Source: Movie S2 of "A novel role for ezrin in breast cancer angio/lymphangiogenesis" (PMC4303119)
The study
The authors test whether ezrin, a membrane-cytoskeleton crosslinker and Src substrate, affects the ability of breast cancer cells to induce blood and lymphatic vessels. They compare human MDA-MB-231 cells carrying constitutively active Src (MDASrc) with the same cells depleted of ezrin by shRNA (MDASrc shEZR).

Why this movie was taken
Tumour cells were mixed with Matrigel and injected under the skin of immunodeficient mice (Rag2γ or nude). After 12 days the plugs were exposed by skin-flap surgery in anaesthetised mice and imaged by spinning disk confocal microscopy. Green is FITC-albumin injected into the jugular vein, which shows perfused blood vessels; the red signal is not explained. The caption describes a time-lapse and z-stack compilation of an MDASrc plug, plus a confocal image of an MDASrc shEZR plug with a dotted plug boundary and 200 µm scale bars. The first and last frames show one unlabelled field without boundary or scale bar, so this is probably the MDASrc plug, but that is unsure. Frame interval and z-step are not given; changes between frames may reflect focus depth, time or both.

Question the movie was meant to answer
What do the perfused blood vessels in the plug look like, and how are they arranged?

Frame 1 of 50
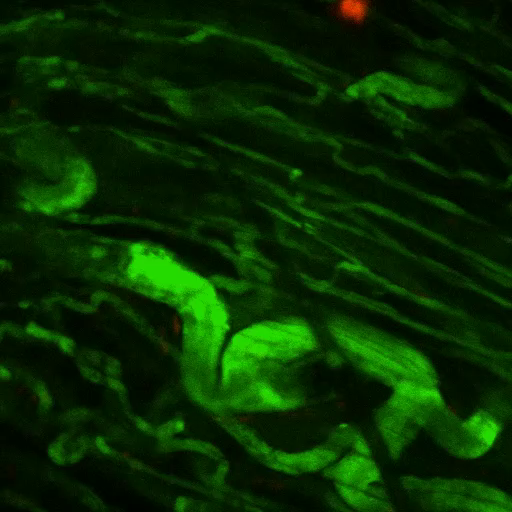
The blood vessels here feed, or run beside, a Matrigel plug of human breast cancer cells, 12 days after implantation under mouse skin. Tumour cells with active Src can release angiogenic signals such as VEGF, known from other work, that make host endothelial cells sprout, join and form lumens connected to the circulation. The experiment asks whether ezrin helps the tumour cells drive this; this field is probably the ezrin-expressing MDASrc plug. FITC-albumin travels in plasma, so it fills only vessels that receive blood and leaves unperfused sprouts invisible.

The network is already perfused and has two distinct parts. A wide vessel bends sharply, makes a U-turn and varies in calibre, as tumour-induced or remodelled vessels often do. A straight dark band cuts across it, but lumens match on both sides, so an opaque strand nearer the lens probably shadows one continuous vessel that forks beyond the band. Thin capillaries nearby run nearly parallel with short cross-links, a layout typical of skeletal muscle, so these may be host vessels of the skin muscle layer; smaller coiled vessels lie on the opposite side. Dark streaks along the wide lumens are probably columns of red cells displacing labelled plasma, which would suggest flow. The tissue between vessels stays mostly dark, so albumin is largely retained, though one frame cannot measure leak. Other blunt vessel ends may simply leave the focal plane, and the unexplained red-signal body cannot be identified.

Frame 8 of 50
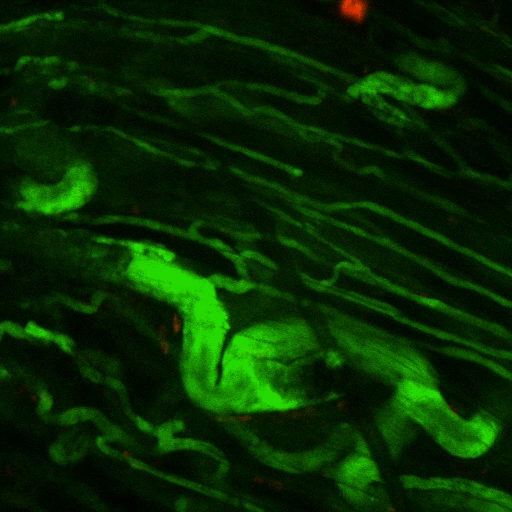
The perfused network probably did not remodel here; the focal plane seems to be moving through it. Capillaries that looked broken now run as continuous, branching tubes through the muscle-like layer, while one limb of the forked vessel and the curved vessel below the wide U-turn fade together. Gradual, opposite changes across the field fit a depth shift better than vessels opening and closing, and support reading many blunt ends as optical cuts. The ends along the dark band do not fill in, as expected for a shadow.

The wide vessel now shows its bend as one lumen, opening into a broad pouch. Bright and dim patches rearrange between frames at the pouch's neck, as unevenly mixed plasma and red cells would, and blood probably passes from there through the side of the pouch that lines up with the forked vessel. The dark, mottled pocket at the pouch's far end instead repeats the same pattern in every frame, so whatever fills it hardly moves. A thin, jagged dark line beside the pocket also stays in place and sharpens; a wall fold or tissue septum could make it, as could the edge of the still material. The surrounding tissue stays dark, with no obvious spread of albumin.

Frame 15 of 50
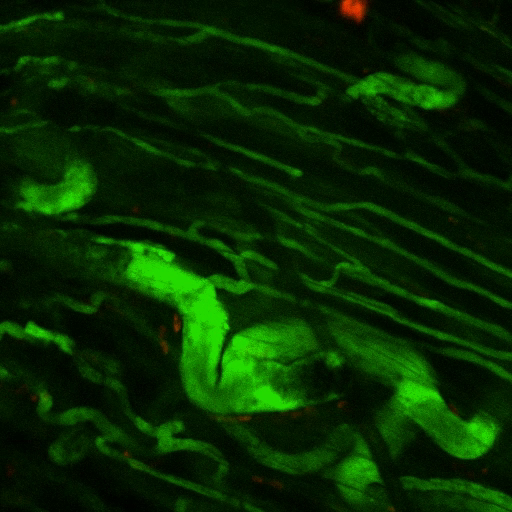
Blood keeps moving through the wide vessel while its wall and the capillary network hold still. Vessel outlines, branch points and blunt ends barely change across the field, so the focal plane has nearly stopped moving and depth no longer easily explains the shifting signal inside the lumen. FITC-albumin patches in the bend and at the pouch's neck change from frame to frame without a steady trend, as expected when red cells, which exclude the label, pass through labelled plasma. The patches cannot be followed from one frame to the next, so flow direction and speed remain unknown.

The pouch's dark, mottled far pocket does not share this motion: its pattern repeats from frame to frame as steadily as the tissue outside the vessels. Blood there is probably stagnant, with packed red cells or perhaps a clot beside the moving stream. The plasma-rich wedge on its border is too bright to show whether its plasma moves. The jagged line keeps its kinks while patches near the neck change, which favours a fixed structure over a boundary between streams. No albumin visibly accumulates outside the vessels.

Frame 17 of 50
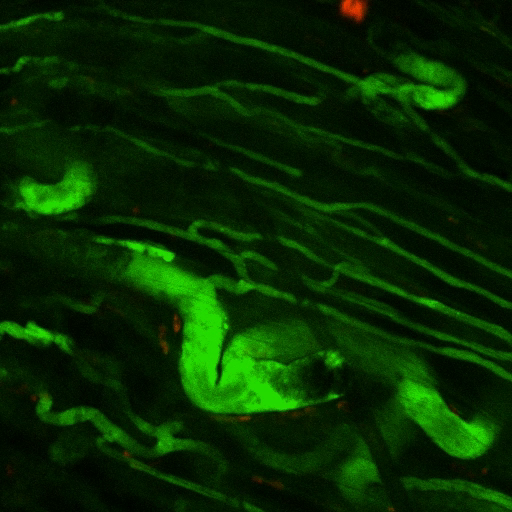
The focal plane is probably moving through the network again, exposing how the wide vessels and capillaries may connect. One limb of the forked vessel and the curved vessel below the pouch fade steadily, while capillaries beside the muscle-like array sharpen into longer tubes. Perfusion loss would not readily explain such graded, opposite changes. The small coiled vessel beyond the array now shows a clearer hairpin, and a long capillary reaches its base while another leaves it. These are probably real junctions, with the vessel feeding or draining the array, although crossing at nearby depths remains possible.

In the pouch, the part beyond the jagged line dims while the mottled lumen on the near side stays bright. This fits two compartments at different depths separated by a wall fold or septum, or two overlapping vessel segments. The plasma-rich wedge has broadened toward the bend; moving blood and the depth shift could both contribute.

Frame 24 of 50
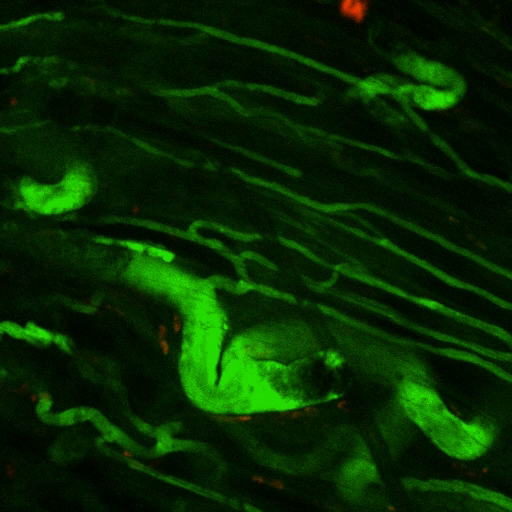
Blood still streams through the wide vessel while the network around it keeps its shape. Vessel outlines, capillary junctions and the dim out-of-focus limbs hardly change overall, so the depth shift suggested in the last note was small or has stopped, apart from brief back-and-forth wobble. Inside the bend, paler and brighter bands of FITC-albumin now curve around the inner fold, roughly parallel to the wall. They re-form with different widths from frame to frame, as expected if red cells and plasma travel in layered streams around a sharp turn.

The plasma-rich wedge in the pouch fills in toward the bend, where signal still shifts, and then levels off; passing blood and depth could both contribute. Its sloping border with the darker pocket hardly moves, and the mottling inside the pocket repeats from frame to frame. The border therefore probably separates moving or freshly mixed plasma from still, cell-packed blood or a clot, rather than two poorly mixed streams.

Small, elongated red-signal bodies stay beside the outer wall, so they are not circulating cells; perivascular cells are possible, but the signal is unidentified. Albumin still does not visibly build up outside the vessels.

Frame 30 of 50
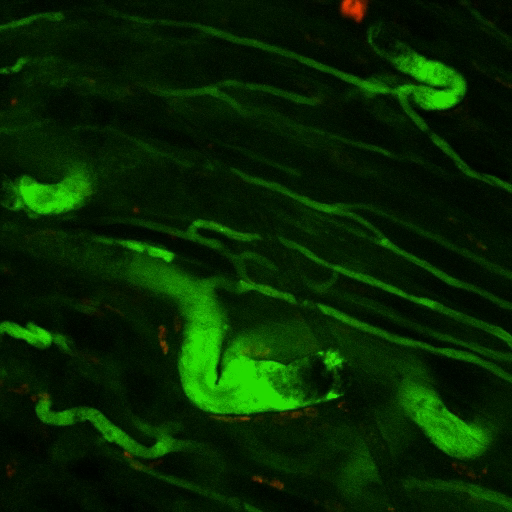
The blood vessels keep their shape while the focal plane probably moves again, separating layers of the network. The straight limb of the wide vessel, several muscle-like capillaries and the lower forked vessel dim, while the small hairpin vessel sharpens. Closure of the dimming vessels is less likely, because the changes are graded and span the field.

The shift helps trace connections. One capillary stays bright up to a fork, where one branch fades and the other sharpens, so its daughters probably run at different depths. The hairpin's lower limb now meets the departing capillary cleanly, strengthening the case for a real junction, and its other limb runs into a hooked edge that looks like one wall of a dark-centred lumen. Dark patches in that limb may be red cells excluding FITC-albumin. The dark band across the vessels begins to show faint paired edges, as an opaque strand above them would when focus approaches it.

In the wide bend, a pale band again curves around the inner fold, supporting layered blood flow. The pouch's plasma-rich region looks fuller toward the bend, but depth and fluctuating flow cannot be separated. Its jagged border and still, mottled pocket persist, and albumin still does not visibly accumulate outside vessels.

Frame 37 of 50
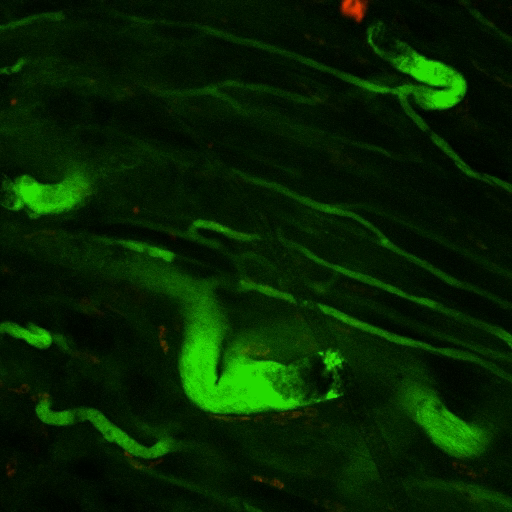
The blood vessels keep their layout and perfusion while the focal plane probably continues slowly in the same direction. The straight limb of the wide vessel and many muscle-like capillaries dim further, whereas the hairpin stays bright and its far end becomes clearer, with a bright rim around a dark, mottled centre. Red cells packed centrally, with FITC-albumin plasma along the wall, could produce this, as could an oblique optical cut.

In the wide bend, the pale curved band gives way to more even albumin signal, within the usual fluctuation of flowing blood. Fine lengthwise streaks in the wide vessel beyond the pouch also suggest layered flow. By contrast, the pouch's still pocket resolves into small dark spots outlined by albumin, which look like crowded red cells that are not moving. A dark gap in the short capillary beside the straight limb also stays put. It is therefore not a passing red cell; a stalled cell or bulging endothelial nucleus is possible. No albumin leakage is evident.

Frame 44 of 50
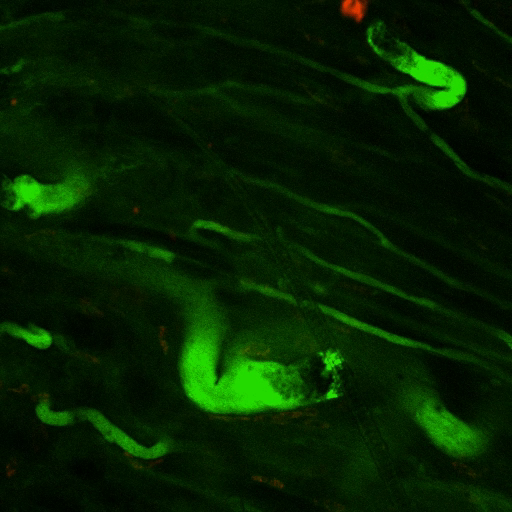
The blood vessels remain perfused and unremodelled, while focus probably keeps drifting toward the side facing the lens. The straight limb of the wide vessel and most muscle-like capillaries dim further, but the hairpin's rimmed far end and a capillary beyond it brighten, so falling perfusion or loss of circulating FITC-albumin is a poor explanation.

The strand behind the dark band now comes into view: straight, with paired edges and evenly spaced cross-bars between them. This is probably a stray mouse hair lying over the exposed tissue; mouse zigzag hairs have a single-file, ladder-like medulla (PMC10403492), and bands in mouse hair are 6–12 µm apart (PMC8652267). It casts the shadow that cuts the wide vessel between pouch and fork and breaks the capillaries it crosses, so those gaps are not vessel ends or stalled cells. The fixed gap in the short capillary beside the straight limb lies well away from the hair and still needs another cause, such as a stalled cell or endothelial nucleus.

In the pouch, the plasma-rich wedge keeps its sloping border and the honeycomb pocket repeats from frame to frame, consistent with blood that is stagnant there. No albumin visibly collects outside the vessels.

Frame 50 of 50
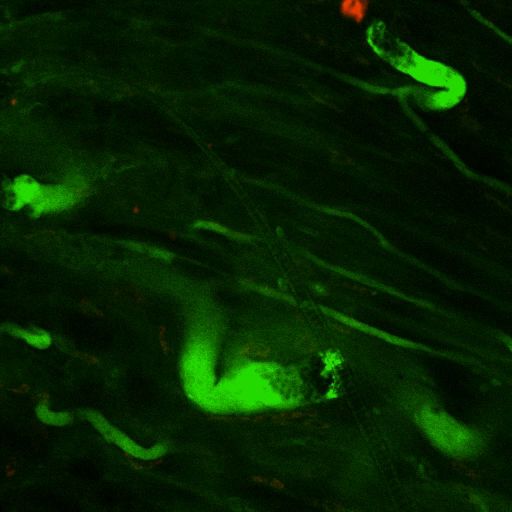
The blood vessels end the movie perfused and in the same arrangement, while focus probably keeps drifting toward the side facing the lens. Most muscle-like capillaries and the straight limb of the wide vessel dim gradually, but the hairpin stays bright. The hair's ladder and two edges sharpen and it narrows to a tip, confirming that it lies above the vessels it shadows. Small FITC-albumin-filled knobs beside it brighten too. These are probably capillaries cut as they turn up through the focal plane, as one does where a capillary bends toward its knob; new sprouts are unlikely.

In the pouch, the region beside the plasma-rich wedge is a honeycomb of small dark spots outlined by albumin, probably crowded red cells separated by plasma. This region, the wedge's border and the lumpy bright patch at the far end barely move, so blood there is probably stagnant; a clot is possible but unproven.

A faint haze rises slightly across the field, as focus nearer the surface could cause; it does not gather around any vessel, so it is weak evidence for leakage. Overall, wide, tortuous vessels lie among thin parallel capillaries; sprouting itself was not seen.

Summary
Host blood vessels carry FITC-albumin plasma through and around the probable MDASrc plug, 12 days after implantation. Tumour signals such as VEGF may have recruited or enlarged some of them, but the movie shows only established, perfused vessels. With no frame interval given, times are frame numbers.

In frame 1, a wide, sharply bending vessel lies among thin, parallel capillaries. By frames 8–15 many broken-looking capillaries become continuous. By frame 24 a capillary meets a small hairpin vessel, and by frame 37 the junction is clear. The straight limb of the wide vessel fades from about frame 16, and most capillaries fade from frame 30, while the hairpin brightens. Such opposite changes fit movement through depth, not remodelling or lost perfusion. Focus probably moves toward the lens, because the strand that shadows the vessels from frame 1 sharpens last; its ladder pattern shows that it is probably a stray hair.

Albumin patches and curved bands shift in the wide bend and pouch neck while nearby structures hold still (frames 1–24), so blood is probably moving there. In the same pouch, a dark pocket keeps its pattern from frame to frame throughout, changing only slowly as depth changes. It resolves into a honeycomb by frame 37, which suggests crowded, stagnant red cells. No albumin leakage is evident; a slight, diffuse rise in haze from frame 46 is probably due to depth.

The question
The movie answers partly. The perfused vessels have two forms: wide, tortuous segments of uneven calibre, with bends, a fork and a pouch (frames 1 and 15), and narrow, nearly parallel capillaries with branches and cross-links (frames 15 and 24). The pouch and the forked vessel are probably one vessel, divided only by the hair's shadow. The two forms lie close together, and the hairpin appears to join capillaries directly (frames 24–37). Focus changes show that the network occupies several depths.

The parallel capillaries resemble skeletal-muscle supply, so they may be host vessels rather than new ones. Without a plug boundary or visible tumour cells, I cannot place vessels inside the plug. Without an shEZR movie, ezrin's effect cannot be judged.

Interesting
1. Moving and still blood lie side by side in the pouch: signal at the neck reshuffles in frames 1–15, while the mottled pocket next to it does not. Stagnant packed red cells, a clot or a fold of cells in the wall could explain this. I am fairly confident that the pocket is still, but not of what fills it. Fast imaging at one depth with labelled red cells and platelets would test it.

2. A thin capillary widens abruptly into the hairpin (frames 24–50). This could be an enlarged tumour-induced vessel or a normal venule. I am fairly confident of the junction, but unsure of the vessel's identity. Three-dimensional reconstruction, flow tracking, pericyte and venous markers, and comparison with tumour-free Matrigel would help.

3. Small, elongated red-signal bodies line the outer wall of the wide vessel and persist in place (frames 15–50); similar ones lie elsewhere in the field. They could be perivascular macrophages, other stromal cells, tumour cells or autofluorescent material. I am confident that they are not circulating, but not of their identity. Spectral imaging, unlabelled controls and staining for macrophage, pericyte and human-cell markers would distinguish these.

